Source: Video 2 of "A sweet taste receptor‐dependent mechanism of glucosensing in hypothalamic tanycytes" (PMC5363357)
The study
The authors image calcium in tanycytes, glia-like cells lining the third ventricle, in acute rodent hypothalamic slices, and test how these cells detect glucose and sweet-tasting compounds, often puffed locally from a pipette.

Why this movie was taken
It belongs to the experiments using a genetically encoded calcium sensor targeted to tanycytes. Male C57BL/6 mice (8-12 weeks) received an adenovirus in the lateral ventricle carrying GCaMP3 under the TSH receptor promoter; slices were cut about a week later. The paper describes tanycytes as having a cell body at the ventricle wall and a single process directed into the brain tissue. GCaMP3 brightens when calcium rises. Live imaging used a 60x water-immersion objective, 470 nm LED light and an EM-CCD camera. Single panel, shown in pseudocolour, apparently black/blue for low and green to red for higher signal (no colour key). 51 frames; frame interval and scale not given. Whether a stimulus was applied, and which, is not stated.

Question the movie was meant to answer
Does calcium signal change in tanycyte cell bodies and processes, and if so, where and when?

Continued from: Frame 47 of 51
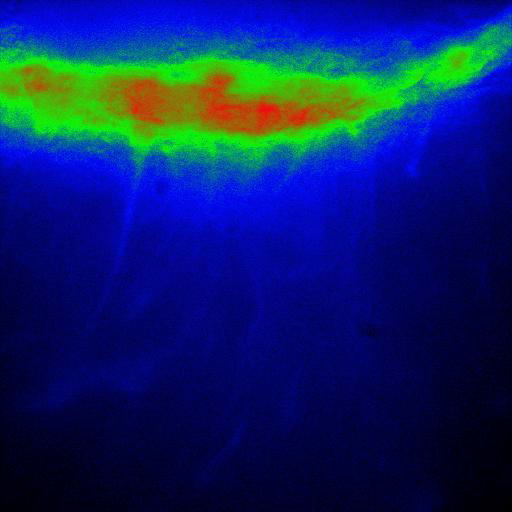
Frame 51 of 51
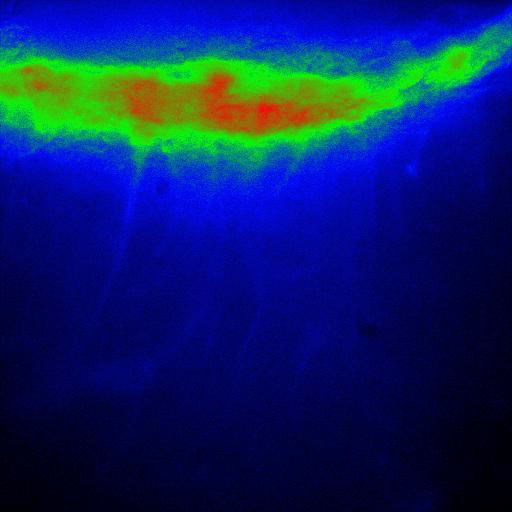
Tanycytes end the movie with their cell bodies nearly settled, while calcium events still come and go in single processes. The main cluster barely dims, so its removal and supply of calcium are now close to balance. A neck at its gap-side edge fades by frame 50.

In the gap, a process shows faint signal well below the layer in frame 48, then lights up closer to it in frames 49 and 50 and is almost gone by frame 51. In frame 50, a small patch of cell bodies above it brightens on the ventricular side and is already fading in frame 51. This order, deep process, near process, then body, fits inward spread, probably by local store release or entry, and resembles frames 38-40 in the same part of the gap. No signal is seen crossing the layer, so body and process could still belong to different cells. A nearby process loses signal along its shaft yet keeps a bright swelling, perhaps partly structural.

The deep segment near the bent process clears by frame 50. The deep patch in line with the forked process loses its far end, brightens nearer the ventricle, then dims.

Calcium therefore changes in both bodies and processes, sometimes in sequence and often independently; the trigger remains unknown.

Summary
Tanycytes line the third ventricle and each sends a process into the hypothalamus, so calcium signals could link ventricular fluid to deeper tissue. GCaMP3 reports such signals in both compartments here. After one cell's early peak faded by frame 5, a larger rise began at separate sites in frames 7-8. It recruited most of the wall by about frame 15, probably through ATP or gap junctions between neighbours, or through a shared stimulus. Processes joined from frames 9-10, and raised signal was seen in deep tissue by frames 14-20. Removal prevailed in much of the layer from about frame 22, interrupted by a cluster surge in frame 30 and a gap rise in frame 40. Meanwhile, individual processes fired in turn, often with no matching rise in the cell bodies above, which favours local store release or entry. By frame 51 the layer closely resembles frame 1, except that the early-peaking cell is dimmer. The resting pattern therefore probably reflects mainly sensor expression and tissue thickness, and calcium removal largely restored baseline.

A companion recording of the same field, which appears to run straight into this one, gives the comparison. Over 197 frames, single cells and single processes flash there, but the wall as a whole stays almost flat after its first few frames. Sporadic local events are thus background activity, whereas the wall-wide rise and the crowd of process events that accompanies it are a distinct response.

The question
Yes: calcium signal changes in both cell bodies and processes, and the movie shows this clearly. Bodies rise in frames 7-15, beside the central cluster, at the far end and on the upturned wall, and in the gap until about frame 22; they recover mainly from frame 22 onward, with renewed rises in frames 30 and 40 and a small one in frame 50. Processes rise from frames 9-10, are active in deep tissue in frames 14-20 and keep flaring until frames 49-50. Where and when are answered only partly: display saturation hides body peaks, overlap and focus obscure which process belongs to which body, and there is no time or distance scale. Because no stimulus is stated, the movie cannot show what triggered the response, or whether glucose or sweet compounds did.

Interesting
First, processes flare while the bodies above stay comparatively steady (frames 14-16, 33, 42), and isolated process flashes also occur in the companion recording when the wall is quiet. Processes may be semi-independent signalling compartments that the wall-wide response makes more active. I am fairly confident of the local rises, less so of their origin. Sparse labelling with fast volumetric imaging, with store depletion or calcium-free medium, would test this.

Second, signal seems to travel both ways: outward in frames 14-15 and 17-18, inward in frames 9-13 along the clearest long process, 16, 25-27 and 48-50, the last followed by a small rise in the bodies above. In other work, nutrients on tanycyte bodies sent ATP into the tissue at about 3.6 µm/s, similar to calcium in the processes (PMC5681271). The inward events here suggest tanycytes might also carry information from tissue to ventricle. Confidence is moderate for the long process and low elsewhere, because overlapping processes could mimic movement. Puffing ATP at one end of a single traced cell, with line scans, would test direction.

Third, rises start at separated foci and then fill the cells between (frames 7-15), suggesting recruitment between neighbours. Tanycytes are strongly coupled through connexin 43, but whether their calcium waves pass through these junctions or a released signal was not known (PMC6275304). Confidence is moderate, since a shared stimulus with different delays also fits. P2Y1 antagonists, apyrase or gap-junction blockers during focal stimulation of one cell would separate these.

